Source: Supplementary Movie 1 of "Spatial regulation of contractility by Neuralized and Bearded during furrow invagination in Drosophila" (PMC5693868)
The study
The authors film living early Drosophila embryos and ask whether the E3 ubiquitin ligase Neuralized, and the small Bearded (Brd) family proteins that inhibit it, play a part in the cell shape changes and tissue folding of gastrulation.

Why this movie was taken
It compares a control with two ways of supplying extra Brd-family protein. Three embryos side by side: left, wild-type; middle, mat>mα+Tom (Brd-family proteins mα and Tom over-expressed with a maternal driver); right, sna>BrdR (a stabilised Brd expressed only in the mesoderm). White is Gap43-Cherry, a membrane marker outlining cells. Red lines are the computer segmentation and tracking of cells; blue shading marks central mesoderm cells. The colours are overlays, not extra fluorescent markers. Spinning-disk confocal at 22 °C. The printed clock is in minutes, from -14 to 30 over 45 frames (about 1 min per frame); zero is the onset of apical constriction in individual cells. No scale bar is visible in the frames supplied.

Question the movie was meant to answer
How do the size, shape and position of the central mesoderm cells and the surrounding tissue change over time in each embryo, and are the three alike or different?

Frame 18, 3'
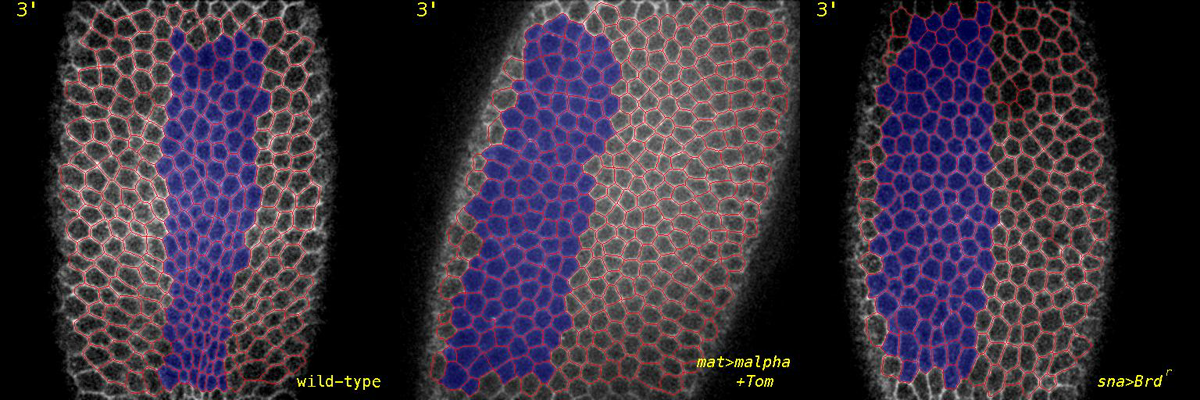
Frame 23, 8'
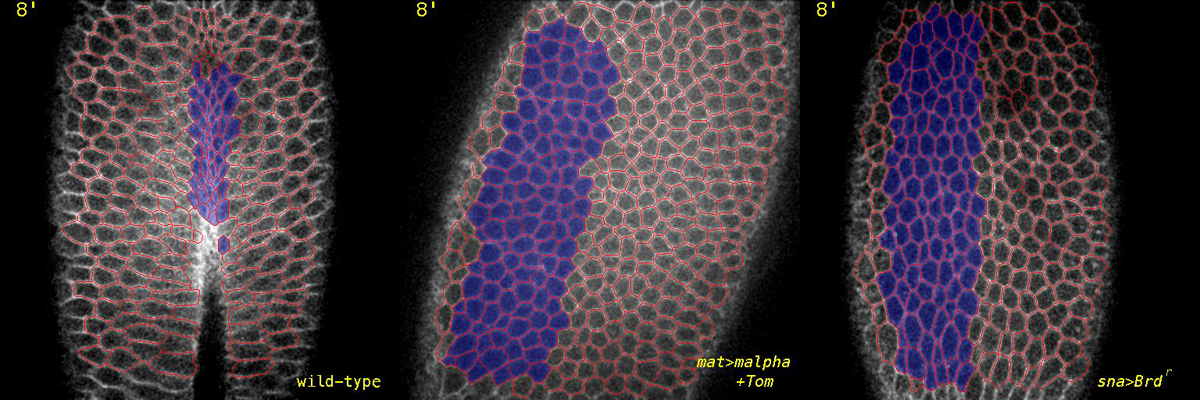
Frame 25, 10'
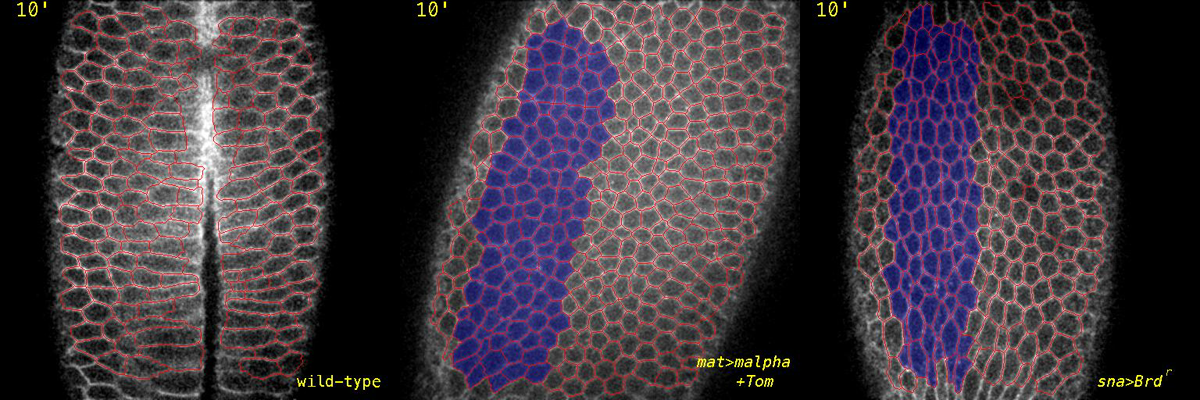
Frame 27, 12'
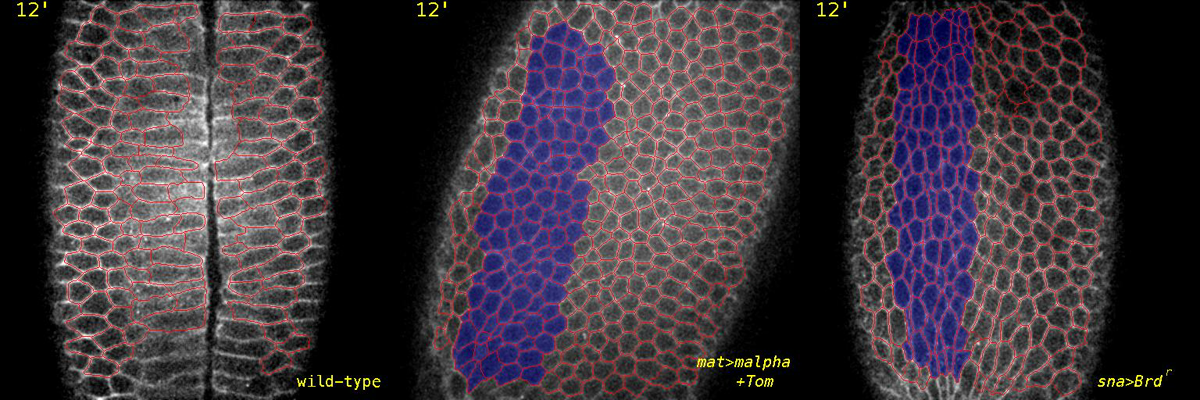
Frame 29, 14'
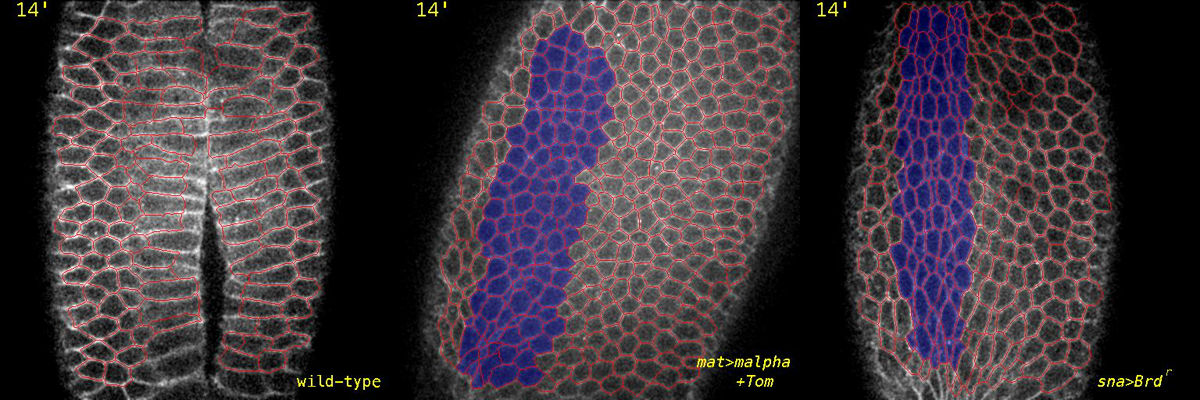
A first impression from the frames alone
Mesoderm cells become long and narrow along the head-tail axis before they lose much apical area. Seen: by 3 min the stabilised-Brd apices are lengthened along the axis nearly as much as wild-type ones, although mean apical area has barely fallen. By 8-12 min they are strongly elongated beside broad neighbours. The mα+Tom cells stay rounded over this period. Established: wild-type apices shrink and become anisotropic together because the tissue resists shortening along its long axis. Inference: shape anisotropy and area loss can be separated. Weak tension may suffice to polarise cell shape while the ratchet that stabilises area loss fails, or the cells may be stretched along the axis by contraction beyond the band's ends. The mα+Tom embryo lacks even the early shape change, so the two perturbations may differ in kind as well as strength.

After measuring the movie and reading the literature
Weakened mesoderm is stretched lengthwise before it shrinks
In two fly embryos with weakened Neuralized function, one of each kind filmed, the cells that should shrink and fold inward first lengthened by about 15-20% along the head-tail axis, together with neighbouring cells, while their surface area hardly changed; what pulls on them was not tested.

The cause could not be tested: the movies contain no cuts, no force measurement and no view beyond the band ends. The shape change itself is confirmed, in one stabilised-Brd embryo and one Neuralized-depleted embryo.

Wild-type ventral cells narrow while losing apical area. At 3 min they are elongated 1.25:1 with 66% of their area. Stabilised-Brd cells are 1.19:1 with 97%, and reach 1.54:1 with 89% at 8 min (107 cells). Matched by area instead of time, they remain far more elongated than wild-type, so the stated refuter fails. Roll correction leaves the rise intact.

These cells become longer, and do not only narrow: by 21% at 8 min, against at most 3% for the wild-type band. Cell-centre motion gives a 1.23-fold tissue stretch, and flanking cells stretch too (1.17). The top and bottom of the band move in opposite directions. Stretch is greatest beside the bottom, where cells fan together and later fold. The Neuralized-depleted embryo lengthens by 13-16%, starting at the bottom, which then contracts while the rest is still long. It is absent in two wild-type embryos and a Brd mutant.

I favour stretching by contraction beyond the ends (about 55%). Several results count against it. The strain gradient inside the stabilised-Brd band is modest, and wild-type also contracts first at the bottom yet the rest lengthens by only 2-6%. Narrowing across the band is as large as lengthening, so active narrowing that pushes tissue lengthwise remains possible (about 20%). Only 29 of 126 cells survived strict tracking, and opposite motion of the ends was measurable in one of the two embryos.

The claim that mα+Tom differs in kind is weak: no lengthening in the main movie, but 11-18% late in Movie 2. The ratchet idea was not tested.

The paper plots area for these genotypes and aspect ratio for wild-type and Brd mutant, with activated Rho and its rescue by legend. The stretched cells are visible in Figs 1e and 3e without comment in the passages read. Fig. 2 and SFig 3 were not viewed. The nearest opened work reports that anisotropy need not follow constriction and that passive cells beside an induced furrow stretch, and that tissue geometry sets furrow-cell anisotropy. What is left as new is lengthwise stretching of weakened mesoderm. Wider fields, several embryos per genotype and cuts at the band ends would decide.

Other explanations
1. Weak local AP tension polarises shape while the area ratchet fails (first reader's first option): about 10%. Explains r, but not AP above baseline or flank lengthening. The ratchet itself was not tested.
2. Active narrowing across the band, or compression from the flanks, with area conserved, pushing tissue lengthwise: about 20%. For: area is nearly constant and ML falls to 0.78. Against: flanks lengthen too; strain is highest near the bottom end. mat>mα+Tom narrows without lengthening (tissue ML 0.90, AP 1.00 at 10 min), but it is already losing area (mean 0.93), so this is not a clean test.
3. Large passive cells stretched by small constricting neighbours inside the band: about 5% as the main cause. In sna>BrdR all size classes are elongated (1.59, 1.61, 1.59 at 10 min). Against this dismissal: in neur-degrad at 9 min the smallest third has higher r (1.53, against 1.28 and 1.33).
4. Posterior midgut or germband movement pulling on late-folding mesoderm: about 10%, overlapping the main explanation. No dorsal or posterior view is available to test it. Onset near t=0 and a ventral fan argue against it.
5. Roll, curvature, overlay or focal-plane effect: about 5%; roll tested, focal plane not testable from one plane. A single unusual sna>BrdR embryo cannot be excluded; neur-degrad agrees, n=1.

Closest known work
Nearest opened: PMC7717907 (Rho1 optogenetics; passages): anisotropy does not correlate with amount of constriction in wild-type ventral cells, and dorsal cells next to an induced furrow stretch. Same: shape and area can be decoupled; passive neighbours stretch. Left as new: lengthening along AP of the weakened mesoderm itself, with its flanks.
PMC5440693 (passages opened): wild-type furrow tension is about twofold higher along AP; tissue geometry sets anisotropy; perturbed cells stall at larger area and constrict more isotropically. Differs: here cells are more anisotropic and absolutely longer.
PMC5693868 (source, opened): the same embryos; area but not shape plotted for these genotypes.
Abstract openings only, papers not opened: PMC8896829, PMC9187723, PMC8284804, PMC11081494. None of these openings states this result; their full texts were not checked.

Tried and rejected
First segmentation over-split cells, replaced. A parallel run returned nothing. The first neur-degrad measurement was over-split and showed AP falling, against the finding; redone with smoother segmentation and one outline checked by eye. Strict tracking lost most sna>BrdR cells, so frame-to-frame fits were used. Quarter motion failed for lower neur-degrad quarters. Roll and duplicated frames rejected as causes. Wild-type in Movie 2 after about 10 min gave too few cells. I withdraw my earlier argument that mat>mα+Tom narrowing to 0.66 without lengthening excludes active narrowing: by then its cells had lost about a third of their area.

